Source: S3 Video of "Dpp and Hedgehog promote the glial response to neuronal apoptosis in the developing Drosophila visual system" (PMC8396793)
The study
The authors use the developing eye disc of Drosophila larvae to study how glial cells behave, during normal development and after cell death is induced in the retinal region, and test what several signalling pathways, including JNK, do in this.

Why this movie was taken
It is the control for a comparison with discs mutant for hemipterous (hep r75), a kinase in the JNK pathway. No cell death is induced. The eye disc was dissected and cultured. Glial cells express GFP (green; repo-Gal4 driving UAS-GFP); other cells are not labelled. Single panel, 20 frames. Scale bar 50 µm. The frame interval, total time and orientation are not stated. Blue and red lines are drawn on the images and are not explained in the text; they probably trace the edge of the glial field at the start (blue) and the end (red). To measure motility, the authors compared the position of points on the glial front at the start and end of each movie.

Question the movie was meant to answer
How do the glial cells and the edge of the glial field behave over time in a control eye disc?

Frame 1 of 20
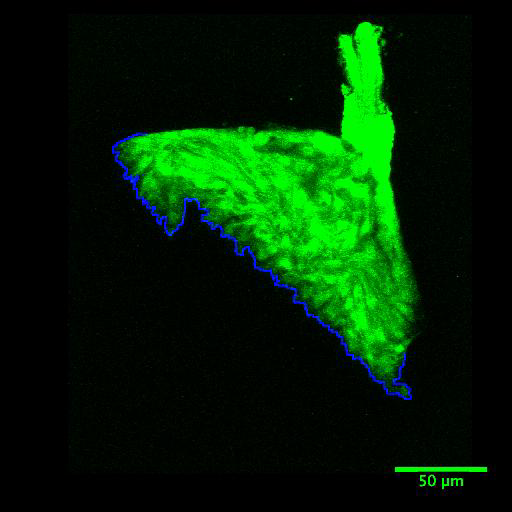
The retinal glia have left the optic stalk and spread as a fan beneath the developing retina. The repo-driven GFP fills the stalk, where packed glia saturate the signal, and continues into a field of elongated cells and processes, many of them directed from the stalk toward the front. In other work, photoreceptors differentiate behind a morphogenetic furrow that sweeps anteriorly, and their axons run back and out through the stalk to the brain. Glia enter the opposite way, from the stalk, and follow photoreceptor differentiation; their front normally lags a few rows behind the youngest photoreceptors (PMC7595039). In cultured discs most later glia come from divisions within the disc (PMC5042436), and some go on to wrap the axons.

Here the front stretches roughly 210 µm across the disc and lies about 85 µm from the stalk base at its middle. It is serrated, with a deep notch near one margin and a small protrusion at the opposite tip, so leading cells have advanced unevenly. The GFP-negative region ahead is probably unlabelled anterior epithelium rather than empty space.

With JNK signalling intact and no induced death, this disc sets the baseline: how far does an undamaged glial front move in culture? One frame cannot yet show whether these cells are moving.

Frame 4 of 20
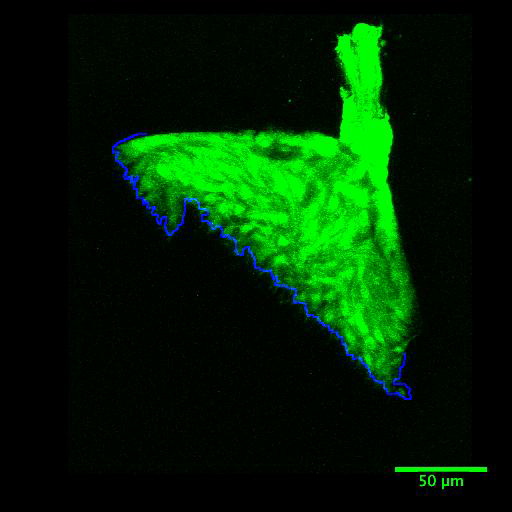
The glia are rearranging within the field, and their faint leading edge has already moved about 2–3 µm. Between the stalk base and the middle of the fan, cell bodies and processes change shape and position from frame to frame. A GFP-poor gap there narrows as neighbouring glia appear to fill it, and the bright profiles around it look longer and more continuous. This points to motile cells sliding past one another, perhaps along the photoreceptor axons, although glia moving in depth could produce some of the same change.

At the middle of the front, faint GFP extends a few micrometres past the starting outline, probably thin leading processes; the brighter profiles also move up but stay behind the outline. The deep notch persists. The trailing margins of the fan, on both sides of the stalk, have shifted inward by about 1–2 µm each, which together is nearly as much displacement toward the front as the edge itself shows. Much of this gain is therefore probably the disc moving or changing shape. So the glia are active in culture, but this step is not yet a clear collective advance over the tissue.

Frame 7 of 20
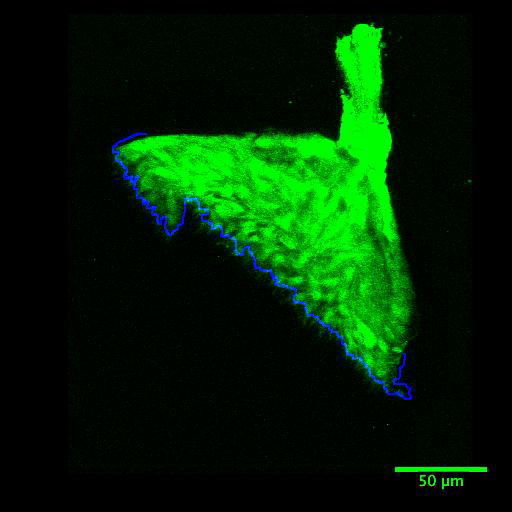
The glia keep changing places while their front moves only about 1 µm further, roughly what the tissue itself shifts. Near the deep notch, one brightly labelled cell first looks rounded and then lengthens into a spindle among its neighbours, as a cell squeezing through a crowded layer would, although movement in depth could look similar. GFP-poor spaces are opening as well as closing: the one near the posterior margin is broader though less dark, and a cleft running from the stalk base beside the outer strand of glia has become clearer. The earlier filling of a gap is therefore better read as local reshuffling than as steady packing.

Along the middle of the front, a fringe of fine spikes reaches typically about 4 µm past the starting outline, with the longest near 6 µm. These are probably leading-edge processes that probe ahead while the brightest profiles stay behind. At the un-notched tip the small starting protrusion dims to well under half its first signal, by retraction or by moving out of focus. The posterior margins have shifted about another 1 µm toward the front, so tissue movement can account for most of this small gain.

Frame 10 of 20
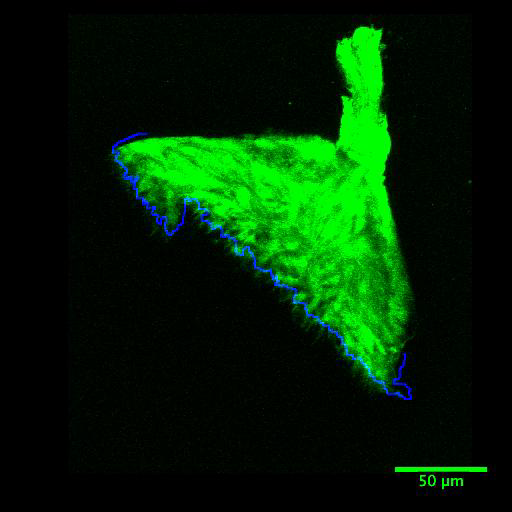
The leading glia extend their front a little further, mainly through fine processes. The fringe at the middle and toward the un-notched end is denser, with single spikes reaching about 7–9 µm past the starting outline, and short spikes also fringe the lobe beside the notch. The typical edge gains only about 1.5 µm, however, and the trailing margins shift by almost as much in the same direction. The denser fringe is therefore the better evidence of process growth; the forward shift itself can be largely tissue movement. The brightly labelled profiles move up too but mostly remain behind the outline, which fits probing ahead of any cell-body advance.

Behind them, glia below the stalk base now form longer streaks fanning toward the front, perhaps aligned along photoreceptor axons. A rounded GFP-poor spot several micrometres wide opens just behind the front, then partly fills. It could be a transient gap or an unlabelled cell, and by itself does not indicate glial death.

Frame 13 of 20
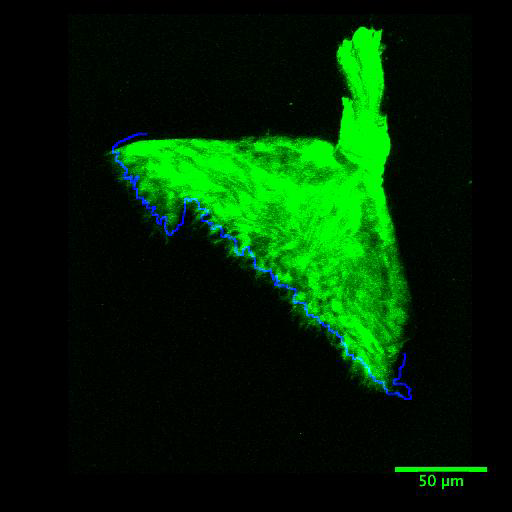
The glia fill in their leading edge, and some cell bodies now seem to be following the processes. The fringe past the starting outline is brighter and more continuous along the middle and toward the un-notched end, and the edge of the bright profiles moves up by about 2 µm to reach the outline. The faint tips gain only about 1 µm, no more than the trailing margins shift, so tissue movement could explain the tips' gain but less easily all of the filling behind them.

Just behind the middle of the front, slender streaks give way to short, rounded, bright profiles. These are probably cell bodies arriving beneath the leading edge, though glia changing depth or a rising GFP signal could look the same. Small dark holes, about 2–3 µm wide, are becoming visible between them. Short processes also project into the deep notch, which remains open.

Farther back, glia fanning from the stalk form a more continuous bright sheet, partly because the signal there is increasingly saturated, while the cleft beside the outer strand widens and darkens, so redistribution remains uneven. The GFP-poor spot near the front enlarges to about 11 µm, then becomes irregular as labelled profiles encroach on it, which favours a changing gap between glia over a stable unlabelled cell.

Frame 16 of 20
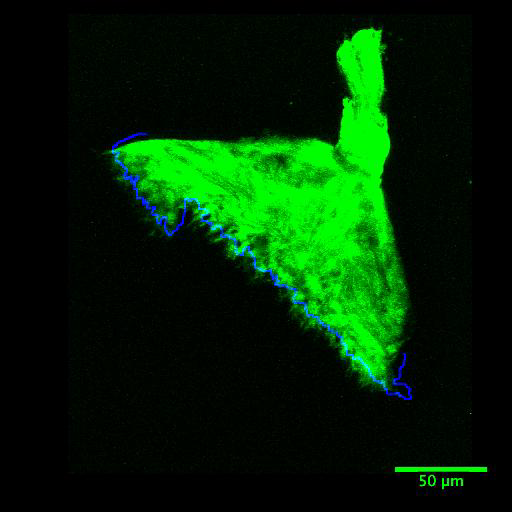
The leading glia add little further reach, but labelled profiles keep filling the edge behind their tips. The fringe still extends roughly 6–9 µm past the starting outline, and its spikes change shape without a clear further gain. With the stalk and trailing margins almost still, drift is unlikely to be hiding a large advance. The bright profiles beneath the front creep about another 1 µm and now lie just past the outline at its middle, a slow filling rather than a collective surge.

The leading band is also becoming perforated: small dark holes, about 2–3 µm wide and roughly 5 µm apart, stand out between the bright strands. They may be axon bundles, unlabelled cells or plain gaps between processes.

Farther back, the upper part of the cleft beside the outer strand partly fills, leaving a darker pocket lower down, while the GFP-poor space near the posterior margin deepens. Neighbours probably slide into one space as they leave another, though movement in depth remains possible.

The larger GFP-poor spot behind the front loses its irregular outline and becomes a compact space about 10 µm wide, still dark and in nearly the same place. That persistence weakens my earlier preference for a changing gap: an unlabelled cell or other local obstacle is again plausible.

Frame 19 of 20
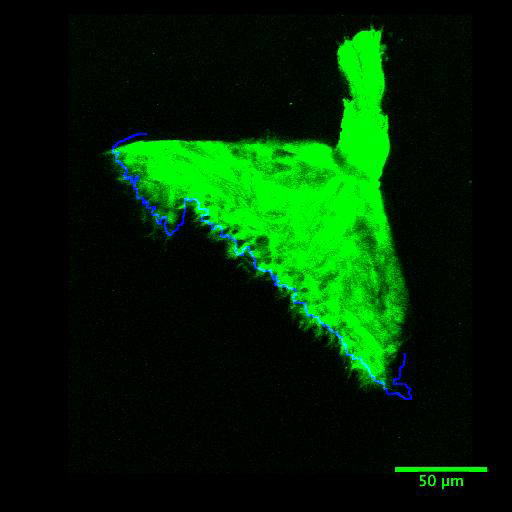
The leading glia nearly hold their reach while they thicken and rework the edge. The spikes toward the un-notched end and on the lobe beside the notch look sharper and more separate, but most still end about 6–9 µm past the starting outline. Behind their tips, bright profiles creep about another 1 µm past that outline, and the trailing margins shift by a similar amount, so process turnover continues with little net advance. The small holes in the leading band grow sharper and more numerous, so the labelled glia there resemble a lattice around unlabelled spaces.

Farther back, labelled strands divide the GFP-poor space near the posterior margin into narrower slits. The upper part of the cleft beside the outer strand stays filled, while the pocket below it darkens at its near end. Between them, glia form a more continuous sheet with streaks fanning from the stalk, consistent with cells sliding along axons or changing depth, although saturation now hides many boundaries.

The persistent spot behind the front shrinks to about 7 µm as bright strands close around a rounder core that stays dark but does not darken further. Glia may be surrounding an unlabelled cell or obstacle, or slowly closing a gap. So far, this control shows active glia and only a modest edge advance; without a time scale, I cannot give its speed.

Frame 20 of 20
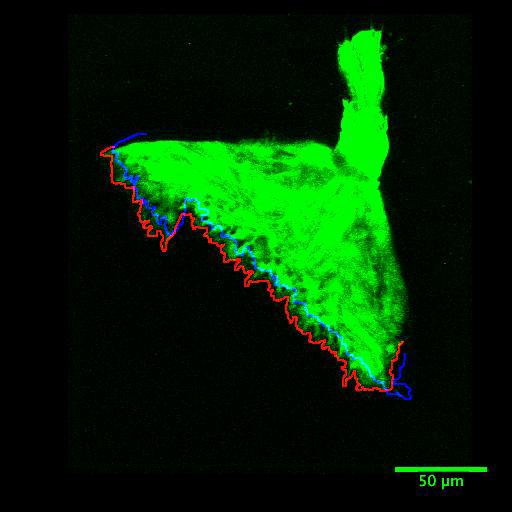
The glia at the front hardly change in this last interval: their processes look much as before, while the dark spot behind them becomes paler and smaller, too briefly to call it closed. The new outline appears to mark the final edge, so it sums up the whole movie. Along the middle and toward the un-notched end, the final edge lies mostly 7–10 µm ahead of the start, with a few spikes further out; on the outer side of the lobe beside the notch the gain is smaller in places.

The starting notch and the tip of the lobe beside it are displaced forward together by about 8–9 µm, so the leading glia did not fill the notch. The small protrusion at the un-notched tip has faded away. The trailing margins on both sides of the stalk now lie about 5–7 µm inside their starting positions, so disc movement or deformation probably accounts for most of the gain.

The rear half of the band between the outlines now holds brightly labelled profiles, and only its outer half is mainly dim processes. This undamaged front therefore creeps: processes lead, labelled glia fill in behind them, and glia reshuffle farther back; a JNK role needs the hep comparison.

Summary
Retinal glia leave the optic stalk and spread along the basal side of the eye disc. From other work, they follow photoreceptor differentiation, and their front normally lags a few rows behind the youngest photoreceptors (PMC7595039). The frame interval is unknown, so frames are my only clock.

In frame 1 the GFP-labelled glia form a fan with a serrated, notched front. Throughout, they reshuffle within the fan, opening some gaps and closing others. The faint edge moves from the start: about 4 µm by frame 7, 6–7 µm by frame 13, and only about 1 µm more by frame 19. Brightly labelled profiles follow, reach the starting outline at about frame 13 and continue slowly past it, while the leading band becomes perforated by small dark holes.

The final edge lies mostly 7–10 µm ahead. However, the trailing margins and stalk base shifted about 5–7 µm over the movie, mostly by frame 13. Tissue movement or deformation may therefore explain most of the gain, leaving perhaps 0–3 µm of advance over the tissue.

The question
The movie answers this partly. Control glia are active: they rearrange inside the field (frames 1–20), and their processes extend at the front and turn over. The edge advances modestly and keeps its shape, as the two outlines in frame 20 show, without a collective surge.

How much of the advance is true migration is unclear. The tissue shifts in the same direction (compare 1 and 13). The filling of the edge by bright profiles argues for some real forward movement of glia, but the leading band is also about a quarter brighter by the end, which makes tips and profiles easier to detect. Speed cannot be given without a time scale, and a role for JNK cannot be judged without the hep r75 discs. In other work, JNK activated in the eye progenitors draws glia past their normal limit without acting in the glia themselves (PMC5360344), so the cells that need hep would also have to be identified.

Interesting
1. The notch in the front persists, about 20 µm deep in both outlines, though processes reach into it. Glia may lack a local photoreceptor cue or meet a barrier; dissection damage is also possible. Confidence is high for persistence, low for cause. Labelling photoreceptors, axons and matrix would test this.

2. Glia border a dark spot behind the front that opens at frame 8, widens to about 11 µm by frame 13 and shrinks to about 7 µm by 19. From about frame 13 many smaller holes, 2–3 µm wide and roughly 5 µm apart, also stand out along the leading band. The spot may be an unlabelled cell or a slowly closing gap, and the holes may be axon bundles that glia surround. Confidence is moderate that both are real, low for cause. A membrane marker for all cells, with axon and death markers, imaged in depth would separate these.

3. The glia below the stalk base and toward the notched side become a brighter, more continuous sheet, gradually and from early on. Cells may be arriving from the stalk, dividing in place (the main source of new glia in cultured discs, PMC5042436), flattening or changing depth; rising GFP or altered focus could look alike, and saturation exaggerates the continuity. Confidence is low. Tracking sparse photoconverted glia and nuclei in three dimensions would tell.

